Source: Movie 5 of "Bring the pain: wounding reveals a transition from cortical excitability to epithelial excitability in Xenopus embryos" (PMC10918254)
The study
The authors use a pulsed laser to wound Xenopus laevis eggs and embryos at stages from zygote to gastrula, and film by confocal microscopy how cortical F-actin and intracellular free calcium behave before and after the wound.

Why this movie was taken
It belongs to the part of the study that looks at calcium after wounding at different developmental stages. It shows the surface of a late gastrula, wounded by laser; wounds in this study were made in the animal hemisphere. Embryos were injected with mRNA at the one-cell stage; the marker here is the calcium sensor GCaMP6 (greyscale, brighter when intracellular free calcium rises). No drug or genetic treatment is mentioned. Single panel, 88 frames, 512 by 512 pixels; the movie width corresponds to 500 µm. No clock or scale bar is visible in the frames seen, and the frame interval is not given.

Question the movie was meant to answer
Does intracellular calcium change in the epithelium after a laser wound, and if so where and when?

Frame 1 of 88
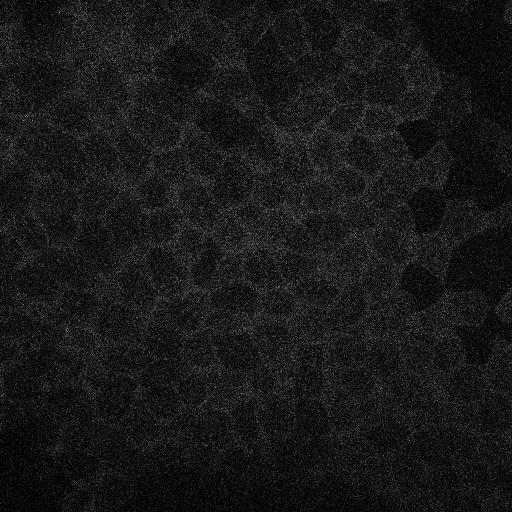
The outer epithelium of the late gastrula is at rest, with cytosolic calcium low and fairly even: GCaMP6 is so dim that the cells emerge only after brightening, and no cell flashes. This superficial layer is a tightly sealed sheet of polygonal cells, here roughly 30 to 50 µm across, covering the deeper cells of the animal hemisphere. In such cells, pumps in the plasma membrane and endoplasmic reticulum normally hold free calcium near 100 nM, against millimolar levels outside and a large store within the reticulum.

A laser wound breaches that barrier. Calcium could enter through torn membrane, and intact neighbours could respond through IP3-driven store release, signals passed by gap junctions, or ATP leaking from damaged cells. In other wounded epithelia the rise helps trigger actomyosin assembly for closure. The experiment asks whether calcium rises here, and how far and how long.

No wound is evident yet, so this is probably the baseline. Several sharply bounded dark cells along one flank probably inherited little sensor mRNA as the injected egg cleaved, rather than holding less calcium; brightness alone cannot separate the two. The paler cell margins probably reflect thicker or less yolk- and pigment-shaded cytoplasm, not calcium concentrated at junctions.

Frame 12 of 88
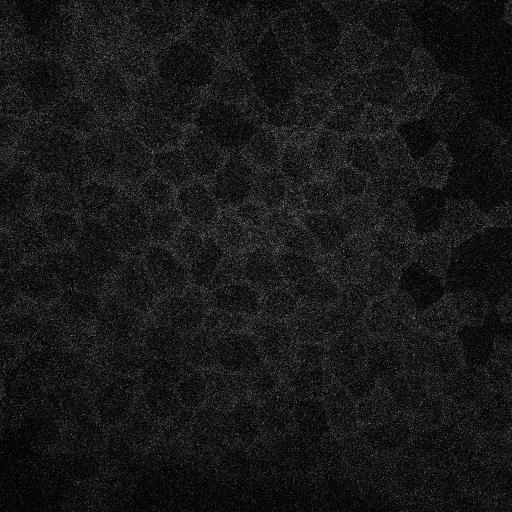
The epithelium is still at rest, and no wound response has begun. Up to frame 12, no cell or patch of cells raises its GCaMP6 signal beyond the frame-to-frame noise, no calcium wave crosses the sheet, and the cells show no tear or pull toward a common point. Pumping and leak therefore appear balanced across the sheet, although brief or small calcium changes could be lost in so dim a signal.

This quiet stretch is useful because spontaneous calcium flashes are known from other Xenopus embryonic tissues. With none visible here so far, a later rise centred on a wound would be easier to attribute to the injury. The same sharply outlined cells along one flank stay dark throughout, which fits stable differences in inherited sensor better than passing dips in calcium. If those cells do lack sensor, they could take part in a later response without showing it.

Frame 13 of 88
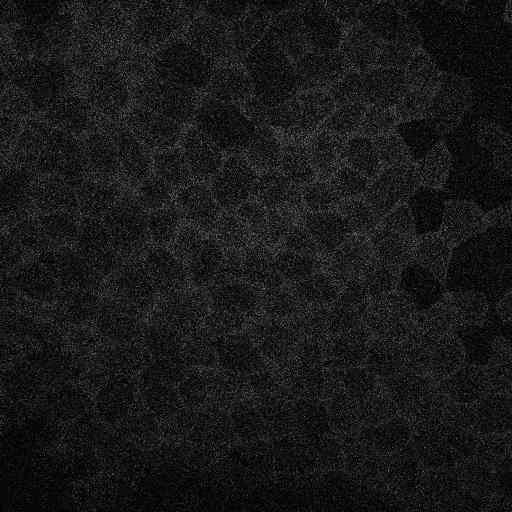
Calcium in the epithelium stays at its resting level: from frame 12 to 13 no cell or group of cells raises GCaMP6 above the noise, and no hole or ring of responding cells appears. If the laser has already fired, the sheet has not yet answered with a detectable rise.

The tissue itself is also still. Cell borders keep the pattern they had throughout the quiet stretch, with no displacement of the sheet, so the small differences in dim outlines are noise rather than junction remodelling, a jolt or a change of optical section. That matters for what follows: a later change in cell shape or position can be judged against a stable baseline. The same dark cells along the flank persist, which still favours low sensor content over a passing dip in calcium.

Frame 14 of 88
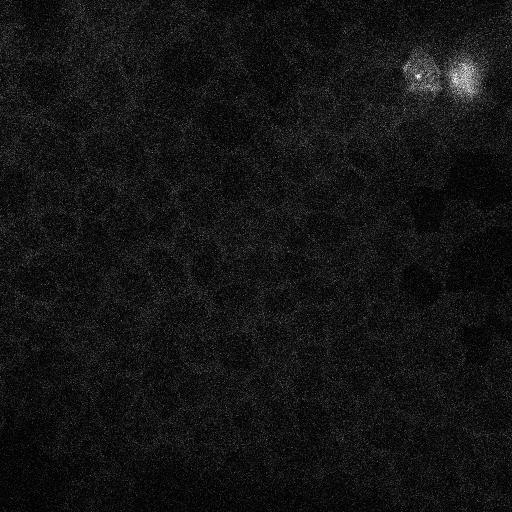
One cell at the edge of the sensor-poor region now carries a strong rise in free calcium, the first clear event in the sheet. GCaMP6 fills this polygonal cell, roughly 40 µm across, within one frame and stops at its border, so the calcium is probably still confined by its membrane. It could be entering through torn membrane, leaving internal stores, or both. A tiny intense spot inside the cell could be the damage site.

A second, brighter glow lies beside it, but it is blurred, follows no cell outline and sits largely over cells that hold almost no sensor. It is therefore unlikely to be a calcium rise in an epithelial cell; light from the laser strike or material thrown out of focus is likelier.

Together these make this the probable wounding frame. However, no hole is visible, so a spontaneous flash in the polygonal cell cannot be excluded, and spread from it would favour injury. The rest of the sheet stays at rest and in place. It is slightly dimmer than before, but so are the sensor-poor cells, which points to an imaging change rather than falling calcium.

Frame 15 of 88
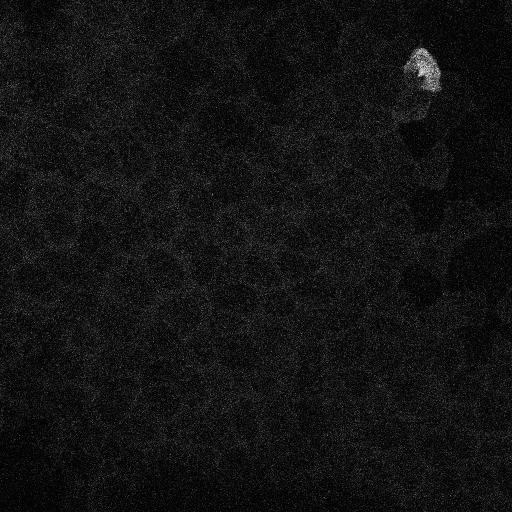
The calcium response stays local: one cell holds a strong rise and the sheet around it remains near rest. That cell keeps the footprint it had in frame 14, but its GCaMP6 signal is now stronger and uneven, intense over most of the cell and dim in one sharply edged lobe of several hundred square micrometres. The edge lies at the tiny intense spot seen before, so the spot probably marks the laser strike, and the dim lobe may be cytoplasm that was bleached, emptied or displaced.

The blurred glow beside it has gone completely, leaving the sensor-poor cells there as dark as the rest of that flank. Pumps would rarely clear so large a load within one frame, and these cells could hardly report one, so the glow was probably a by-product of the laser strike rather than a second responding cell.

An adjoining cell looks faintly brighter, perhaps an early spread, though its sensor content could explain that. No wave crosses the sheet, and the dark cells stay in place, so the tissue is not pulling inward.

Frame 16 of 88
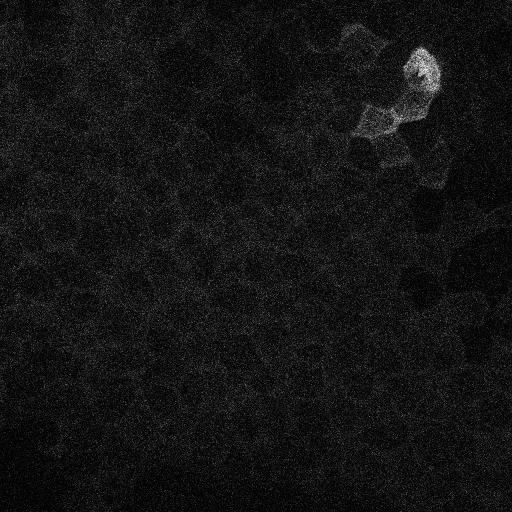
The calcium response is now spreading from cell to cell, which makes injury a likelier cause than an isolated spontaneous flash. The strongly responding cell stays high, and the adjoining cell, only faintly bright in frame 15, has clearly risen, so that was probably the start of the spread. Beyond it, a previously resting cell lights up, and weaker rises appear in a cell beside that one and in another up to about 100 µm from the source.

GCaMP6 fills whole cells and stops at their borders, so each cell is probably raising its own calcium, perhaps by IP3-driven store release triggered through gap junctions or by leaked ATP. A separate cell also brightens across an unlit gap, which would suit a diffusing signal, though sensor-poor cells could relay it unseen.

The dim lobe is now partly enclosed by signal, favouring damaged or displaced cytoplasm within one cell. Most of the sheet remains at rest, and neighbours do not visibly pull inward.

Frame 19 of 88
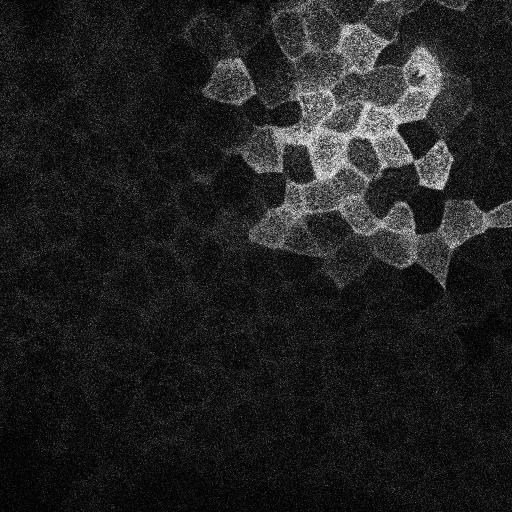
A multicellular calcium wave is now travelling through the epithelium, and its spread from one damaged cell makes a spontaneous flash unlikely. From frame 16 to 19 its leading edge advances from about 100 to 235 µm from that cell, about 45 µm or one cell diameter per frame. Cells brighten in succession, usually first faintly and then strongly, and those behind the front stay high, so uptake by pumps has not yet overtaken calcium release or entry.

Many distant cells reach GCaMP6 levels close to those near the source. Calcium diffusing from the wound alone should fade with distance, so each cell probably renews the signal, perhaps by IP3-driven store release coupled through gap junctions or ATP.

Several dark cells surrounded by the wave brighten weakly, supporting low sensor content in those cells; others stay unlit and could be silent or simply unlabelled. The dim spot in the source cell shrinks to about half its area, perhaps as cytoplasm refills the damaged region. Cell outlines hold their positions, so calcium spreads before any visible tissue contraction.

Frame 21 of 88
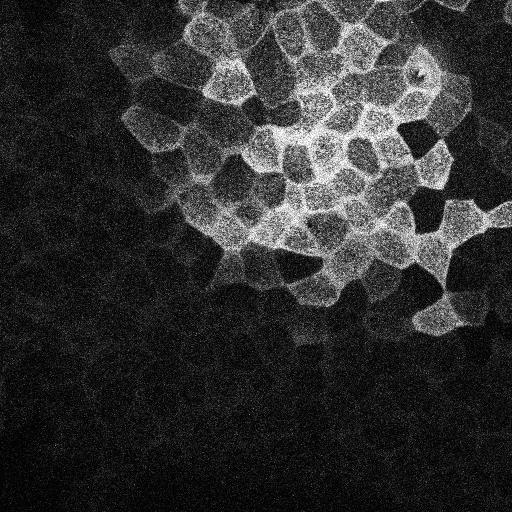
The calcium wave keeps recruiting new cells, its leading edge moving from about 235 to 300 µm from the damaged cell. That is roughly 33 µm per frame, slower than the 45 µm of the first frames, so the pace alone does not show a self-renewing wave: a messenger diffusing from the wound would also slow with distance. The stronger argument remains amplitude, because far cells brighten about as much as near ones, as expected if each releases its own calcium, probably from IP3-sensitive stores.

Cells at the front again brighten faintly first, while many behind it grow brighter still, so release or entry still exceeds clearance. The source cell is also still brightening, with no sign of early recovery, as expected if calcium keeps entering or leaving stores there.

Several cells that were dark within the wave now rise, including one close to the wound that lagged behind more distant cells. Some therefore respond late or weakly, so low sensor content alone may not explain every dark cell; a few remain unlit. The responding cells keep their shapes and positions, with no visible contraction toward the wound.

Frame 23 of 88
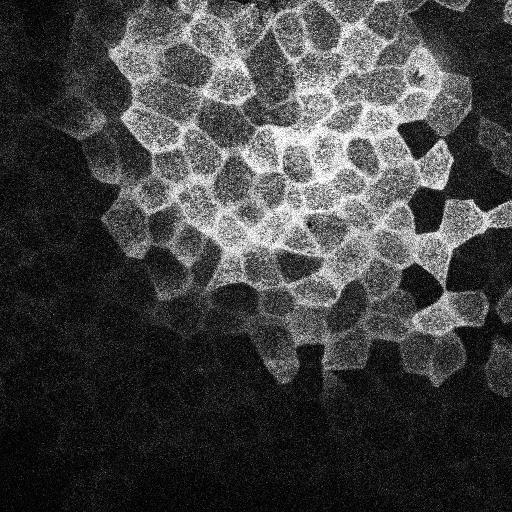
The calcium wave is still recruiting cells far from the wound, but more slowly. Over these two frames its leading edge moves from about 300 to 350 µm from the source cell, near 25 µm per frame, little more than half its first pace. A weakening relay or a trigger that thins out as it spreads would both do this. Cells recruited faintly first become much brighter as the next row begins to respond, so each cell probably takes more than one frame to empty its stores or admit calcium.

At the leading edge, GCaMP6 first rises in one cell's wound-facing end and then more widely, as expected if a neighbour triggers it. Other new responders are brighter at their far ends, though, so uneven thickness or yolk may also shape the pattern.

Many lagging cells inside the wave have now risen, but several beside the sensor-poor flank stay unlit while cells beyond them brighten. The signal either passes through those cells unseen or goes around them. Cells near the source remain high without visible contraction, so neither recovery nor closure is evident yet.

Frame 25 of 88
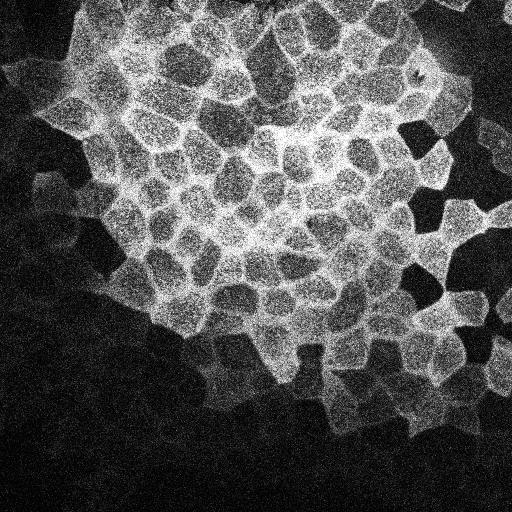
The calcium wave is still recruiting cells as it crosses most of the visible sheet, its leading edge moving from about 350 to 400 µm from the damaged cell and less in other directions. That is 20 to 25 µm per frame, about half the pace of the first frames. Relay may be weakening or a spreading trigger thinning out, and the dim, curved edge may hide the earliest responders.

GCaMP6 first lit only the wound-facing end of one leading cell and now fills it, supporting triggering from neighbours and regeneration inside each cell, probably by store release. Just-recruited cells become strongly bright within two frames, while a fainter row rises beyond them. The front is ragged: a few cells stay dark while others farther out respond, so the signal bypasses them or crosses them unreported.

Some laggards inside the wave are brightening, but the darkest cells by the sensor-poor flank remain unchanged, best explained by little sensor. Cells near the wound stay high and hold position, so neither clearance nor contraction is visible.

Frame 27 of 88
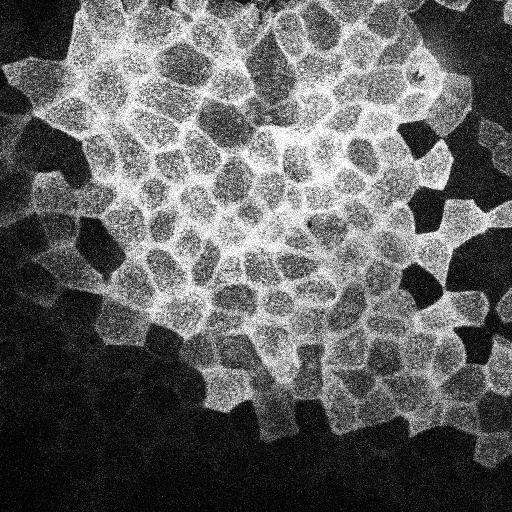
The calcium wave is now mostly filling in behind its leading edge. Toward the side of the sheet farthest from the damaged cell, new cells light up out to about 430 µm, where the field ends. Elsewhere much of the margin holds at roughly 360 to 380 µm, with only a few new cells responding beyond it. Relay may be weakening, but sensor-poor cells or the dim, curving surface could also hide further spread.

In one newly recruited cell, GCaMP6 rises first at the wound-facing end in frame 26 and fills the cell by frame 27, again fitting a trigger from neighbours followed by release within the cell. Many faint responders of frame 25 are now strongly bright, so calcium still enters the cytosol faster than pumps remove it.

One polygonal cell stays dark while neighbours on several sides rise, consistent with little sensor or a silent cell bypassed by the signal. The source cell and its surroundings remain high and in place, so neither recovery nor contraction is visible.

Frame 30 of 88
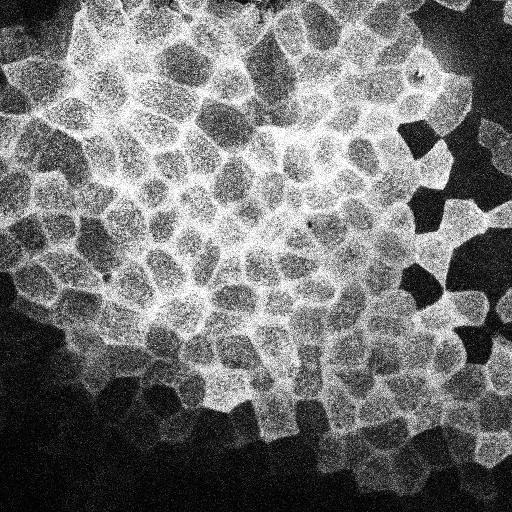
The calcium wave is still travelling, so the near-halt along much of its margin in frame 27 was largely a delay. Over three frames, several resting cells beyond that margin rise along the far and lower sides of the sheet, taking the front from about 380–400 µm to as far as 450 µm from the source cell. That is roughly 15 µm per frame, slower than before, which suggests weaker or less excitable relay, though the dim, curving edge could hide early responders.

The polygonal cell I thought might be silent or sensor-poor now rises gradually, well after its neighbours, so it holds sensor and responds late. Nearby, a cell farther from the wound brightens before a nearer one, so cells probably differ in their threshold or coupling, and the signal can go around slow ones. The darkest flank cells remain unlit, still best explained by too little sensor.

Cells near the wound stay high and in place, with neither recovery nor contraction visible.

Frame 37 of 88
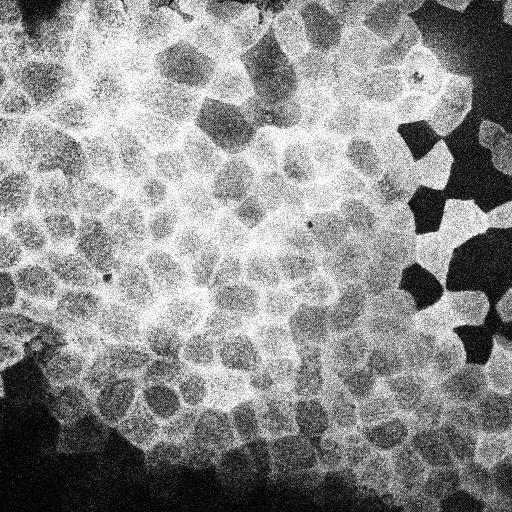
The calcium wave is still recruiting outlying cells, but more slowly, while the tissue behind it stays loaded. Over seven frames the front moves from about 430–450 to roughly 480 µm from the source cell. Most of that gain comes by frame 33, when several faint or resting outer cells become clearly bright; afterwards mainly those cells strengthen, and only a few fainter ones appear. Relay is probably fading, although the embryo's curve carries the farthest cells out of the optical section.

Late cells brighten both around the far edge and in gaps inside it, so slow responders are being filled in. Across much of the sheet, GCaMP6 in cell centres catches up with the brighter margins, suggesting that calcium is still accumulating or evening out, though focus drift or signal saturation could contribute.

The dark defect in the source cell keeps narrowing, to roughly 70 µm², less than half its area at frame 20. That would fit cytoplasm refilling the damaged region or the cortex beginning to seal, though the brighter glow around it may hide its edges. The darkest flank cells show only a faint glow, and neighbours hold position. Neither broad calcium recovery nor contraction is visible.

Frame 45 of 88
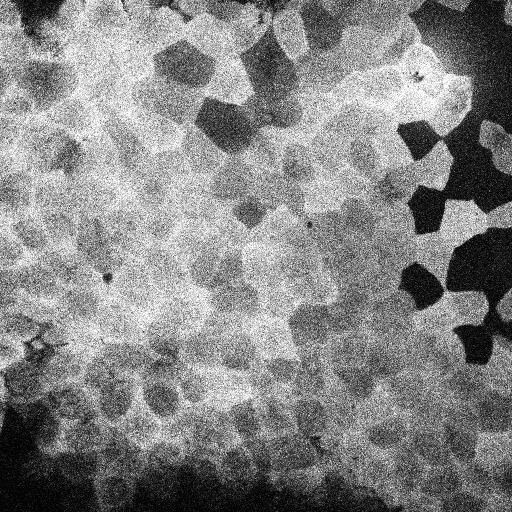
The epithelium is entering a new phase: calcium still spreads at the far rim, while cells between there and the wound are probably starting to clear it. Opposite the source, faint or dark cells brighten in turn, the nearer ones by frames 40–41 and a few beyond them later, taking the front from about 480 to 510 µm, only about 4 µm per frame. Relay has become slow, but has not failed.

In much of the sheet behind the front, GCaMP6 dims modestly, including sharply outlined cells beside the sensor-poor flank, as expected if pumps now outpace release. The source cell and a few neighbours instead hold or rise slightly, standing out by frames 42–45. Continued leak through damaged membrane, or persistent local signalling, could sustain them.

Centre-to-margin contrast also fades, so a focus change or bleaching may contribute, though neither readily explains the bright group at the wound. The source cell's defect remains open-looking and its neighbours hold position, with no visible contraction.

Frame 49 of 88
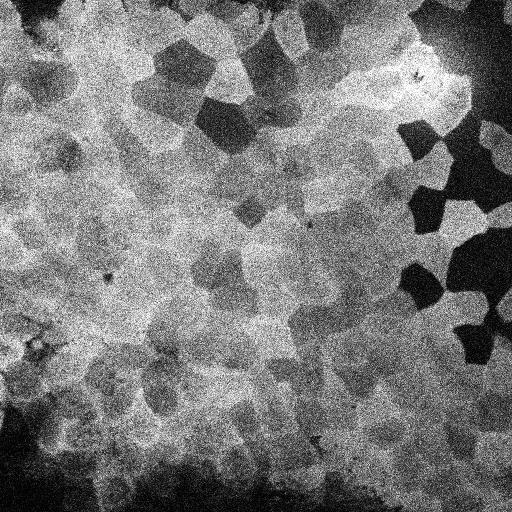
Calcium handling has now split into two zones: most of the sheet is recovering, while the wounded cell and its immediate neighbours keep calcium high. Across the middle of the epithelium GCaMP6 falls gradually over these four frames, as expected if pumps are outpacing fading store release. The fall is uneven, with some cells darkening sooner than those beside them, so clearance rates probably differ between cells, although sensor content adds to the contrast.

The wound group, roughly 130 µm across, holds or brightens and ends sharply at cell borders. That argues against bleaching as the whole cause of the dimming and supports a sustained local source, such as leak through damaged membrane or continued signalling from injured cells; a small focus change could still contribute. A diffuse glow over the adjoining sensor-poor area may be scattered light.

No clear new recruitment appears at the far rim, so the wave has probably almost run out. The defect persists, and neighbours are not visibly drawn inward.

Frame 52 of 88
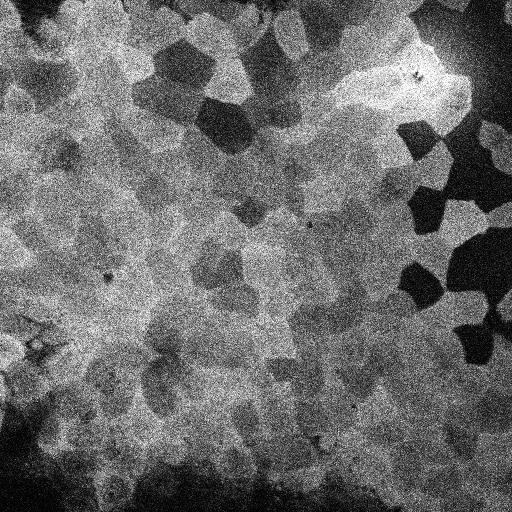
Recovery is now reaching the cells that the calcium wave recruited last. Over these three frames GCaMP6 falls by about an eighth to a seventh across most of the sheet, and the outermost cells, almost steady until frame 49, begin to fall too, though more slowly. Clearance therefore follows roughly the order of recruitment, as expected if each cell releases calcium for a limited time and its pumps then refill stores or export the load. In wounded Drosophila epidermis the order is the reverse, with far cells recovering first and wound-edge cells last (PMC3629559). Here only the wound group fits that pattern.

The wounded cell and its immediate neighbours stay far above the rest, still ending sharply at cell borders. Within this group, the elongated arm and the outermost cell look slightly greyer inside, perhaps early decline, but the change is small and focus could account for it. Persistent leak or local signalling still best explains the group. The defect remains, and neighbouring borders hold position, so calcium recovery across the sheet is proceeding without visible tissue contraction.

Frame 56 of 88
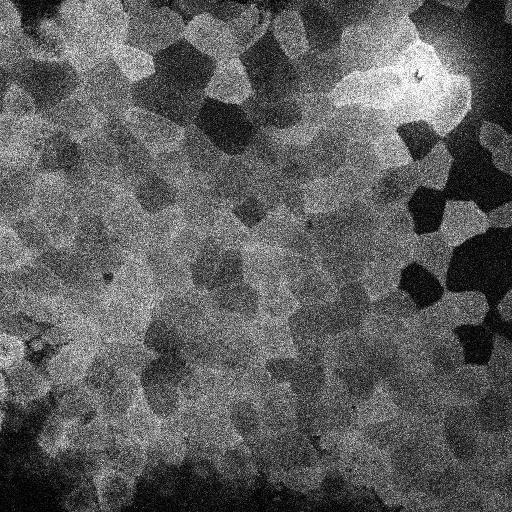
The epithelium continues to recover, with calcium clearance proceeding cell by cell rather than as a sharp returning wave. GCaMP6 falls by about a sixth over four frames across the whole sheet, near and far. Individual cells drop below their neighbours, so polygons that had merged into an even glow stand out again. One cell about midway between the wound and the far edge darkens steadily as a whole, while cells touching it stay brighter. Such unequal decay suggests that each cell's own pumps and remaining release set its pace, with limited equalising through gap junctions, although unequal sensor content adds contrast. Because the fractional fall is so similar everywhere, some bleaching cannot be ruled out, but the steady wound group under the same illumination argues against it as the main cause.

The wound group still holds far more calcium than the rest, so leak or local signalling probably persists there. Its elongated arm and outermost cell remain greyer inside than at their rims, but a decline is still uncertain. The small defect persists, and surrounding borders stay in place, so closure is not visible.

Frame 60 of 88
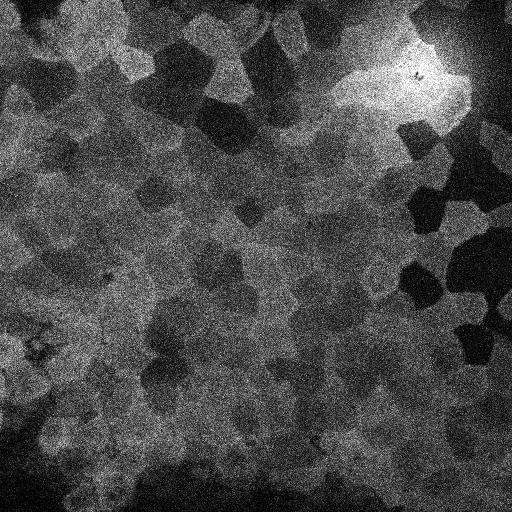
The epithelium is clearing calcium more evenly now, and the latest-recruited cells have fully joined in. GCaMP6 falls by a fifth to a quarter over these four frames in every part of the sheet, from cells near the wound group to those at the far rim. Bright cells lose more in absolute terms, but the fraction lost is much the same, as expected if release has largely stopped and pumps remove a similar share of each cell's remaining load. The differences that remain may increasingly reflect sensor content.

The wounded cell holds its signal almost unchanged, so a local source probably still offsets clearance there. Its immediate neighbours have begun to fall, the elongated arm by roughly a tenth and more at its far tip, which suggests that the source sustains calcium less well with distance. Several cells just outside this group also stay brighter than the sheet beyond, perhaps because some calcium or messenger reaches them, though scattered light could add to it. The small defect persists and cell borders hold position, so recovery is advancing without visible contraction or closure.

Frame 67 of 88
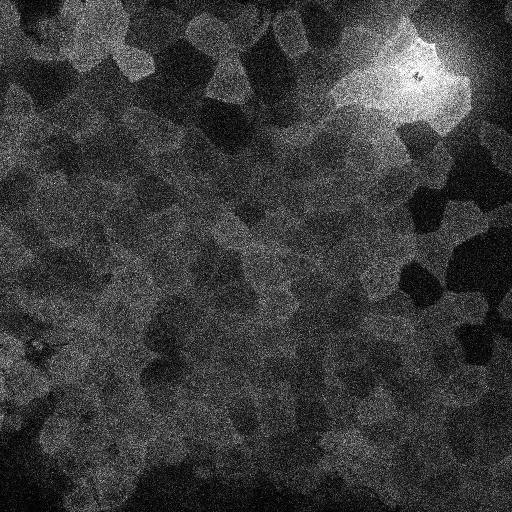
The epithelium keeps clearing calcium, and the high-calcium zone is probably now shrinking toward the wounded cell. GCaMP6 falls gradually over these seven frames across nearly the whole sheet, including the far rim, with no new flash or second wave. Pumps therefore appear to be outpacing release in early and late responders alike. The cells are still more visible than before wounding, so recovery is incomplete.

Within the wound group, the cytoplasm around the defect stays intense, while the elongated arm turns greyer and the cells just outside dim too. It would fit a persistent leak or signal near the damage that no longer sustains calcium as far out, though bleaching or a slight focus change could contribute. The signal loss around a still-bright core argues against bleaching alone.

Inside the damaged cell, a few small round dark spots now stand out along its edge toward the sensor-poor cells. They hold no sensor, so they may be vacuoles or vesicles forming in injured cytoplasm, although yolk brought into the section would look alike. The central defect persists at about 40 µm² and neighbouring borders hold their positions, so no closure is visible.

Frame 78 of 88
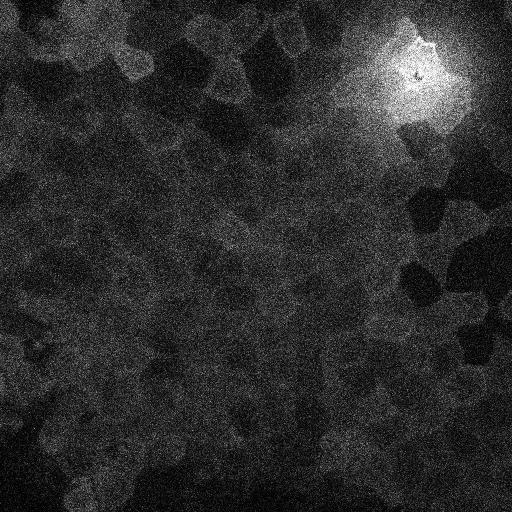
The high-calcium zone keeps contracting onto the damage site as its neighbours recover one by one. Over these eleven frames the elongated arm loses about half or more of its remaining excess GCaMP6 signal, though its outline still shows faintly against the sheet. The step at the border between it and the damaged cell deepens. That border was already visible before wounding, so the arm is a separate neighbour recovering, not part of the wounded cell. The outermost cell dims more slowly, while cytoplasm immediately around the defect stays intense. This graded recovery fits a leak or signal still feeding the damaged cell, with pumps winning sooner in its neighbours. The soft halo over adjacent sensor-poor cells is probably scattered light.

The bright core has also become angular, with some inward-curving sides, and the round dark spots along its edge persist. The damaged cell may be changing shape, but fading neighbours could also redraw its apparent outline.

Across the rest of the epithelium, calcium keeps falling towards rest without a second wave, and contrast between cells fades; bleaching may add to this. The defect changes too little to call healing, and surrounding borders show no inward pull.

